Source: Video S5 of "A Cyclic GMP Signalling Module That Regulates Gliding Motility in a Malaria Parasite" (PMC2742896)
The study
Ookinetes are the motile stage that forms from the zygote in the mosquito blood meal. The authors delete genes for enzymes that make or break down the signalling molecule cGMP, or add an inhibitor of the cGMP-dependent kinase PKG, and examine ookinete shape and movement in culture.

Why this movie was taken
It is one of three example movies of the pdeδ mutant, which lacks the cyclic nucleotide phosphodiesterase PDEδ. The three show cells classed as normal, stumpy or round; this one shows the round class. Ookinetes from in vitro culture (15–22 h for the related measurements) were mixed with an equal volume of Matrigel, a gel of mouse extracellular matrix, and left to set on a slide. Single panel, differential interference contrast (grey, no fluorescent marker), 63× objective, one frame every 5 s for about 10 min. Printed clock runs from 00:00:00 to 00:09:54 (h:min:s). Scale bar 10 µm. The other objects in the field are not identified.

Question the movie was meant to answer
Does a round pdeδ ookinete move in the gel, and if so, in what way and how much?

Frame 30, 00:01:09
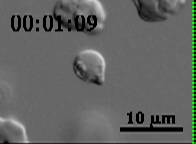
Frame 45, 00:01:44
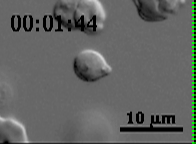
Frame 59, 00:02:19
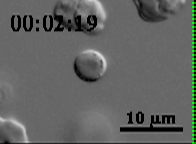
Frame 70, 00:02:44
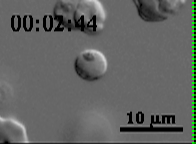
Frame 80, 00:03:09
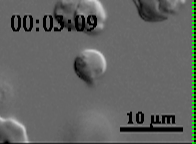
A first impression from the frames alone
The pole circles around one end of the spin axis and the inclusion around the other, so the spin may be normal corkscrew roll without advance. Seen: through nearly four turns the pole appears only along about a quarter of the rim and never on the opposite side. The inclusion stays within the opposite half, apart from passes near the cell middle. A tumbling cell would carry the pole right round the outline. Inference: the spin axis lies roughly along the polarity axis, with the pole some 40-50° off it, so the pole precesses. This revises my note that the presumed apex simply swings sideways. Known from other work: normal ookinetes turn about their long axis as they advance. The rotary part of gliding may therefore survive while the forward part fails, which is more specific than a motor producing off-centre torque.

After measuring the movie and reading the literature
Round malaria parasite spins with tilted tip
In the one film of its kind, a malaria parasite that has rounded up spins in place with its pointed tip circling about 43 degrees off the spin axis; the spinning without travel was already reported by the authors, and only the tilt was not found in print.

Three tests that the idea needs could not be run: the handedness of the spin, a second round cell, and the same angle in gliding cells. Everything below concerns one cell.

Ookinetes normally glide in a helix: they move forward and turn at once. When pdeδ is missing, many round up. This film shows what one round cell does in gel.

The cell turns nearly four times in ten minutes while its centre shifts only about 0.3 µm and its neighbours stay still. Its pointed bump, taken by the authors as the remnant of the apical complex, shows at the rim in 80 of 120 images, always within the same 110°. A dark inclusion loops in the other half in 92% of 109 images. So the first reader saw correctly that the bump never crosses over. The inclusion, though, is not at the opposite end: in the cell's own frame it lies about 90-120° from the bump, poorly fixed.

A single turning body fits both marks with the bump 43° from the spin axis (41-46° across variants). Turning exactly round the tip, or tumbling, fits much worse. Simulated angles from 10° to 85° were recovered in 14 of 14 runs, so the method could have found either. In the last minute the bump sweeps the other way. Fits started from a reversed spin came back to steady-signed rotation with the axis drifting through focus. The turning is uneven in speed and the axis wanders, so it is not a perfect top.

Does the rotary half of gliding survive while the forward half fails? The paper already says so. It states that round cells rotate on the spot, plots rotation speed, and in Fig S4 draws a round pdeδ cell carrying a compressed helix. It explains this by microtubules lying at almost a right angle to the long axis.

What I did not find in print is the oblique axis. A motor running evenly round the apical axis should leave the tip still, and it does not. The drive may be uneven, perhaps because of the membrane gaps the authors saw; the gel may grip one side; or the geometry may be inherited from normal gliding. Numbers in Kan et al. imply about 48° for wild-type helices in gel, but about 76° in vivo, and rounder IMC1h-null cells lose the helix and go straight. That comparison is weak.

No other film here shows a round cell. Fast three-dimensional imaging of many round cells with an apical marker would decide: a shared angle and hand would favour inheritance; scattered angles, uneven drive or grip.

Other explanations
1. Spin about the apical axis, the simplest prediction if microtubules and motor run evenly round the cell at right angles to that axis. Against: 0° and 15° fits fail (pole rms 11 and 8 px); the method recovers 10° when it is true. Under 3%. An off-axis variant (IMC gaps over about 20% of the circumference making drive uneven) stays open.
2. End-over-end tumbling (90°). Against: pole rms 4.4, inclusion 3.6 px; the method recovers 85° when true. 3%.
3. The bump bends or regrows on a still body. Against: the inclusion moves with it and one rigid body fits both to about 2 px. Slight flexing and uneven speed are not excluded. 4%.
4. Spin reversal in the last turn, when the pole sweeps the other way. Tested: reversal starts with smoothing nearly removed returned to the same no-reversal solution, cost 299. 4%.
5. Grip or drag at one patch of gel sets the axis, rather than the cytoskeleton. Not excluded, about 40% as a contributor; the drifting axis is compatible with it. Predicts a different angle in every cell.
6. Stage drift, flow or a neighbour turns the cell. Against: static objects stay still and nothing in focus touches it. 1%.

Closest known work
PMC2742896 (source; opened): the nearest. Same cell; reports, plots and draws rotation without advance. Left as new: only the apex-to-axis angle in this one cell and the slow drift of the axis.
PMC4286792 (Kan 2014; passages read): wild-type left-handed helices, spin vector along the helix axis, velocity oblique to it; cites Vlachou 2004 for 'stationary rotation'. Rounder IMC1h-null cells go straight without helices, the opposite loss, which counts against a simple rule linking shape and roll. No round spinning cell.
PMC3402405 (IMC1h), PMC9719560 (APR2), PMC12607714 (IMC1j), PMC7327484 (ISP1/ISP3) (passages read): pellicle or microtubule studies; no spin axis in the passages found.
PMC3434153 (PPKL; passages read): misshapen ookinetes that only flex.

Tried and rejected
Apex-aligned and tumbling models were rejected. A fixed axis fits worse with the same angle. Pole-only, down-weighted and pinned-inclusion fits left the angle unchanged, but down-weighting gave an implausible inclusion radius and offset, so the pole-inclusion angle is only a range. Spin reversal was tested and not supported. A recovery simulation passed. Handedness was dropped. S1-S4 were unusable for an apex angle. The inclusion was annotated by eye on shading-subtracted images. My first label, 'new case of a known kind', was lowered after Fig S4 was opened.

